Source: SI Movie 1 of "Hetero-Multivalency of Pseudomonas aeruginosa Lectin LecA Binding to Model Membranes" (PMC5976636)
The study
The authors examine how LecA, a protein with four sugar-binding sites, binds to model membranes containing one or more kinds of glycolipid, using nanocube sensors, computer simulation and video microscopy of beads.

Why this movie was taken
It belongs to a set of three in which only the bead membrane composition differs. No cells are filmed. Silica beads coated with a lipid bilayer containing 1 mol% Gb3, a glycolipid already known as a LecA ligand, are placed with LecA in a well coated with polyethylene glycol. The companion movies use Gb3 plus LacCer, or LacCer alone. Single-panel, label-free images from an inverted optical microscope with a 20x objective; beads appear as bright centres with dark rims. No fluorescent marker. The stated interval is 4.8 s per frame, 74 frames; no clock or scale bar.

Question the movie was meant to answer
How do beads carrying this membrane move and behave when they meet one another in the presence of LecA, and does this change over time?

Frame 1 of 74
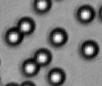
This is a cell-free model of lectin-membrane recognition. Each silica bead carries a fluid lipid bilayer in which about one lipid in a hundred is Gb3, whose sugar headgroup ends in the α-galactose that LecA recognises. LecA is a tetramer with four such sites, arranged as two pairs at opposite ends of the molecule. It can therefore hold several Gb3 molecules on one bead (cis) or link Gb3 on two facing beads (trans). Each sugar bond is weak and reversible, but Gb3 can diffuse within the bilayer, so many bonds could gather where two beads meet. The dense beads sediment and should move by Brownian motion over the polyethylene glycol coating, which limits sticking to the well. The experiment asks whether chance encounters become lasting adhesion.

At the start the population is mostly dispersed: five beads stand apart, while two pairs sit with their dark rims merged, and others are cut off by the field edge. The pairs could already be bridged by LecA, or they could be passing neighbours or clumps formed before filming. One image cannot distinguish these. If LecA bridges them, partners should stay in contact and drift together; if not, they should separate. LecA itself and Gb3 are invisible here, so bead motion is the only readout.

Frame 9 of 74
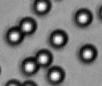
Both pairs now behave as adhering doublets, which weakens the idea that they were only passing neighbours. Over about 38 s their partners keep the same spacing while moving. The lower pair's axis swings more upright, then turns back past its starting angle, while the upper pair tilts less. Thermal motion should have begun to separate unlinked beads, so something probably holds each contact. LecA bridging Gb3 on the two membranes fits, with several weak bonds reforming as others break, although nonspecific sticking remains possible. The swinging also shows that the lower pair is not anchored to the well.

Not every approach reaches contact. The lower pair nears a bead at the field edge closely enough for their rims to meet, then a gap reopens. Even at their closest, about a fifth of a bead diameter still separates their surfaces, far beyond LecA's reach, so this near miss does not test capture. The pair now sits closer to the single bead beside it, but their spacing still exceeds that within a doublet. The other singles wander without joining.

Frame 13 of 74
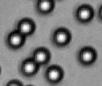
Both doublets survive another 19 s of thermal motion, strengthening the case for lasting adhesion. Each keeps its centre-to-centre spacing while its axis turns about 12° more upright. The lower pair does most of its turning early and the upper pair late, so they probably rotate independently by Brownian motion rather than in a shared flow. The upper pair, which had tilted less before, is therefore not locked to the well either. LecA bridges could renew themselves at such a contact as Gb3 diffuses through each bilayer, but the motion cannot separate this from nonspecific adhesion.

No new adhesion forms among the fully visible beads. The single beside the lower pair hovers close without reaching doublet spacing, and the central bead moves farther from that pair. Their membranes have probably not come close enough for LecA, which is only nanometres long, to bridge them; these near approaches therefore do not test how readily contact becomes adhesion.

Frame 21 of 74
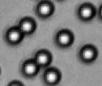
Both doublets stay bound for another 38 s, so whatever holds them outlasts repeated thermal reorientation. The upper pair swings about 12° back, undoing its earlier tilt, mostly in the first half of the interval, while the lower pair mainly wobbles. Such reversible, unequal turning fits independent Brownian rotation rather than a steady flow, and the unchanged centre spacing shows that neither contact opens or tightens measurably. LecA bridges that renew one by one remain a plausible cause, though nonspecific adhesion is not excluded.

The single bead beside the lower pair comes nearer to that pair's upper partner, chiefly late in the interval, until their rims touch. These rims extend beyond the silica: the centres remain about a quarter of a bead diameter farther apart than in a doublet, a gap far too wide for LecA to span. This is therefore probably diffusion toward a first contact, not adhesion yet. The bead above the upper pair and the central bead also drift closer to neighbours, but no new pair forms.

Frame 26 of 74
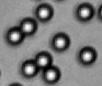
A third bead reaches the lower doublet, the first fully visible encounter in the movie to come down to doublet spacing. It first diffuses away from the upper partner, reopening the gap, then returns and closes the remaining distance within the last 4.8 s. Their rims merge and their centres come within a few percent of doublet separation. The retreat supports the earlier view that touching rims were not adhesion. Brownian motion probably delivers the bead, since LecA acts only across nanometres; once the membranes meet, LecA could bridge their Gb3, with more gathering by lipid diffusion. One frame of contact cannot show whether the bead is captured or merely colliding.

The original doublet keeps its spacing. The newcomer sits roughly at right angles to it, touching one partner, so any trimer is open rather than compact. The central bead and the single above the upper doublet also drift closer to neighbours without making contact.

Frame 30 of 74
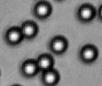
The third bead stays, so the contact at the end of the last interval now looks like capture rather than a passing collision. For about 19 s the newcomer keeps doublet spacing from its one partner, while the original bond also holds. The trimer also keeps its shape: the angle between its two contacts stays near 90° while the whole cluster swings back and forth by about 10°. The newcomer therefore does not noticeably roll around its partner. Several LecA bridges at one patch, with Gb3 gathered there, could resist rolling, but nonspecific adhesion could do the same, and mobile Gb3 might still allow slower rearrangement.

The upper doublet turns about 13° flatter, mostly mid-interval, without opening. The single above it moves away, so that approach never became adhesion. The central bead drifts toward the trimer's middle bead, mainly late, but their centres remain about 40% of a bead diameter beyond contact, far outside LecA's reach.

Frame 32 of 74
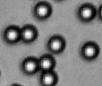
The trimer turns as one rigid body, which strengthens the view that its contacts resist rolling. In under 10 s both of its contact axes swing about 12° the same way, while the angle between them stays just under 90° and neither spacing opens. If the newcomer were held by one freely pivoting tether, that angle should wander. Several LecA bridges spread over a contact patch could lock it, although nonspecific adhesion would look the same and the interval is short.

The upper doublet turns about 20° in the same sense, faster in the second half, and also stays bound. The shared direction could be chance or slight local flow; two steps cannot tell.

The central bead's approach stalls. It comes within about 25% of a bead diameter of contact with the trimer's middle bead, then the gap partly reopens. This wandering fits diffusion without attraction at that range, as expected if LecA binds only when membranes nearly touch.

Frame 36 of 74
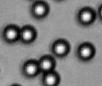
Both clusters stay bound for another 19 s, and their turning is in step for only part of it. In the first 10 s they rock together, each by about 4-5° one way and back. In the last 4.8 s they part: the trimer turns about 9° and the upper doublet about 6° the opposite way. A steady shared flow would not reverse or split like this, so independent Brownian rotation is favoured, though brief local flow early on is not excluded. Contact spacings hold, and the trimer's angle stays just under 90° through these reversals. Its open shape therefore looks locked rather than freely hinged, as multiple LecA bridges per contact could produce, though nonspecific adhesion remains possible.

The central bead slips partway around the trimer's middle bead without binding. Their rims overlap, but the centres stay roughly a third of a bead diameter beyond contact, too far for LecA to bridge. It and the single to its right drift together, mostly in the first 10 s, yet more than half a diameter still separates their surfaces. Adhesion thus appears limited by how often diffusion brings membranes into true contact; no new contact tests capture here.

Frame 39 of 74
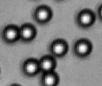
Diffusion brings several beads closer without producing a new adhesion over these 14 s, so supply of true membrane contact still looks limiting. The single above the upper doublet closes in mostly in the last 4.8 s, helped by the doublet's nearer partner swinging up toward it, yet about half a bead diameter separates their surfaces. The right-hand single first backs away from the central bead and then approaches to a similar gap. The central bead lingers about a quarter diameter from the trimer's middle bead. LecA cannot span any of these distances, so these approaches say nothing about capture efficiency.

The existing contacts hold. The doublet turns about 8° at unchanged spacing, while the trimer rocks slightly one way and then 6-7° in the opposite sense to the doublet. Its angle stays near 90°, further support for independent Brownian rotation and a joint that resists rolling. LecA bridges spread across each contact would explain this, but nonspecific adhesion still could too.

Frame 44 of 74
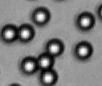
The central bead has diffused almost into contact with the trimer's middle bead, bringing the movie's second closely followed encounter to the edge of LecA's range. It first backs off slightly, then closes over the last three or four frames, from about 25% of a bead diameter beyond doublet spacing to about 5–8%. The gradual approach fits Brownian delivery, as LecA cannot pull across such gaps. Their rims have merged, but the remaining excess spacing leaves true membrane contact uncertain, so capture is not yet shown. If LecA bridges their Gb3, the spacing should settle at the doublet value and the four beads should move together, with the newcomer on the trimer's outer side, making a branched cluster.

The older contacts hold. The trimer rocks a few degrees with its angle still near 90°, and the doublet tilts and swings back unopened. The right-hand single drifts away from the central bead, while the upper single comes nearer to the doublet late but remains about 40% of a diameter from contact.

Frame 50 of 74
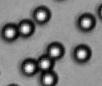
The central bead is captured, turning the trimer into a branched four-bead cluster, as LecA bridging had predicted. It closes the last gap within the first 4.8 s, then keeps doublet spacing for the remaining 24 s. From then on it shares the cluster's motion: all three contact axes turn together by about 2° and then about 5° back, while the angles between them change by no more than about 1°. The newcomer is thus held against rolling from its first frame of contact, so a contact patch with several LecA bridges, perhaps still gathering diffusing Gb3, fits better than one freely pivoting tether. Both closely followed encounters that reached doublet spacing have now held. That suggests efficient capture, with diffusion setting the pace, but two events cannot exclude nonspecific adhesion.

The middle bead now holds three partners without losing any, so its membrane still had adhesive area to spare. The upper doublet stays bound, tilting by about 13°, mostly in the second half. This narrows its gap to the upper single to about 30% of a bead diameter, still far beyond LecA's reach.

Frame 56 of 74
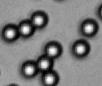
A third encounter becomes adhesion, turning the upper doublet into a nearly straight three-bead chain. The upper single closes part of its gap in the first 4.8 s, stalls about 15% of a bead diameter short, then reaches doublet spacing one step after that and keeps it for the last 14 s. All three closely followed encounters that reached this spacing have now held, so LecA probably needs only brief membrane contact to bridge Gb3, although nonspecific stickiness remains possible. The two contacts stay about 160° apart within a few degrees, so the newcomer soon stops rolling, as several bridges would require.

The branched cluster turns about 7° as one body, its largest late step coming in the last 4.8 s, without opening any contact.

Seven of the nine beads followed from the start are now clustered. The two remaining singles drift together, from about one diameter between surfaces to about 40%, still too far for LecA to act.

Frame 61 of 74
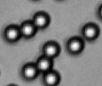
No new adhesion forms over these 24 s, and both clusters keep every contact, so bridging still appears to be waiting on diffusion. The three-bead chain swings about 6° flatter and back while drifting, its bend staying near 160°. The branched cluster turns about 6-7° as one body, mostly in the first 14 s. Two independently moving clusters that hold both spacing and shape fit contacts made of several LecA-Gb3 bridges that resist rolling, though nonspecific adhesion would look the same.

The two remaining singles provide a useful contrast. The line joining them turns unevenly by about 25°, and their gap narrows from about 40% to 25% of a bead diameter, almost entirely in one step. Unbridged neighbours thus change both spacing and orientation freely. Their touching rims do not mean contact, since the gap still far exceeds LecA's reach. The lower single also comes nearer to the branched cluster, mainly in the last 4.8 s, but about half a diameter still separates them.

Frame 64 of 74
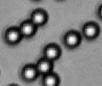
No encounter reaches membrane contact over these 14 s, so no new adhesion forms, and both clusters keep all their bonds. The three-bead chain turns about 10° steeper, fastest at first, while its bend stays near 160° and its spacings hold. The branched cluster drifts away from the chain and turns only 2-3° the opposite way, again without reshaping. Their unequal, opposed turning fits independent Brownian rotation, and the newest contact now survives its largest swing so far without pivoting. Several LecA-Gb3 bridges spread over that patch could resist rolling, although nonspecific adhesion remains possible.

The lower single slips sideways past the branched cluster's nearest bead, staying about half a diameter from it. The line joining the two singles turns about 17°, mostly in the last 4.8 s, while their gap stays near 25%. Steady spacing alone is therefore not evidence of bridging: this gap is far beyond LecA's reach, and the pair reorients without touching.

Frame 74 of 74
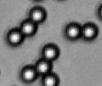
The last two free beads now adhere, the fourth followed encounter to reach doublet spacing and hold. Their gap shrinks slowly from about 27% of a bead diameter to about 16%, wavering on the way, then closes within a single 4.8 s step, as chance diffusion would do. Spacing then stays at the doublet value for about 14 s while their axis swings about 20°. Before contact, turning came with a changing gap; now the pair turns without opening, as LecA bridging mobile Gb3 across a contact patch would allow. A lone doublet cannot show whether the beads roll on each other.

The chain flattens slightly, then steepens by nearly 20°, keeping its bend near 160°; the branched cluster barely turns.

All nine followed beads end in clusters of two, three and four, and no contact has been seen to break. Adhesion thus looks efficient, lasting on a scale of minutes, and limited by encounters. The clusters stay open, suggesting contacts lock before beads can roll into compact packing. Attributing this to LecA-Gb3 still needs a control without LecA, or with competing galactose present before beads meet.

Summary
LecA carries four galactose-binding sites, so it could bridge Gb3 lipids on two beads whose membranes touch. Each bond is weak and reversible, but mobile Gb3 could supply many bonds to one contact. LecA reaches only nanometres, so Brownian motion must first bring beads together. LecA and Gb3 are invisible, so the bridges are inferred.

At the start, five followed beads were single and four formed two doublets, which stayed bound throughout (about 350 s). A third bead joined the lower doublet at about 120 s, and a fourth at about 210 s. The upper doublet gained a bead at about 250 s and became a chain. The last two singles paired at about 335 s. All nine beads ended in clusters of two, three and four.

No established contact broke. Clusters turned independently, and the two larger ones kept their shape. Capture therefore looked efficient and paced by diffusion.

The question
Beads move by apparently Brownian wandering, with no visible attraction at a distance. All four followed encounters that reached doublet spacing held, and the partners then moved together. Over time the population shifts from mostly dispersed to fully clustered (frames 1, 26, 56 and 74), but newer contacts show no clear difference from older ones.

The movie answers how the beads behave clearly, and how durable contacts are only partly: the original doublets were followed for 350 s, the newest for 14 s. Alone it cannot show that LecA–Gb3 bridging is the cause. The companion movies help. With LacCer and no Gb3, beads also touch and cluster, but contacts repeatedly open: about 17 openings in 415 frames, typically after about 50 s. Lasting adhesion therefore tracks Gb3, which argues against simple bilayer or silica stickiness. That membrane still carries a weak ligand, so controls without LecA and without any glycolipid are needed. Competing galactose should be present before contact: in vesicles, a soluble galactoside did not undo formed LecA–Gb3 junctions, whereas removing calcium did (PMC5792463).

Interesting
1. *Locked joints.* The trimer's angle stays near 88° from frame 26 to 74, and the chain's near 160° from frame 53 to 74, each within about 2°. In the LacCer-only companion, open three-bead groups flex by about 20–30° within ten frames, so locking goes with Gb3 rather than with any contact. In other work, beads joined by mobile DNA linkers rearrange after binding (PMC8867909), while LecA in vesicle junctions still diffuses, but more slowly (PMC5792463). Many LecA bridges or slowed Gb3 could explain the locking; bilayer defects seem less likely but remain possible. Rigidity is well supported, its cause is not. Vary Gb3 and LecA density, and measure lipid mobility by photobleaching, at contacts too.

2. *Capture without visible failure.* All four followed contacts held, so LecA may already sit on Gb3 with sites free for a second membrane. Confidence is low to moderate: four events are few, and brief failures between frames could be missed. Count many encounters with faster imaging across LecA doses; excess LecA should block bridging if it saturates Gb3.

3. *Spare adhesive capacity.* One bead holds three partners (frames 45–74), so earlier contacts probably do not exhaust its ligand. In vesicles with 1 mol% Gb3, LecA was seen almost only at contacts (PMC5792463), but soft vesicles make far larger contacts than rigid beads can. The observation is firm, the explanation tentative. Lower the Gb3 content and image labelled LecA or Gb3 for enrichment at contacts.

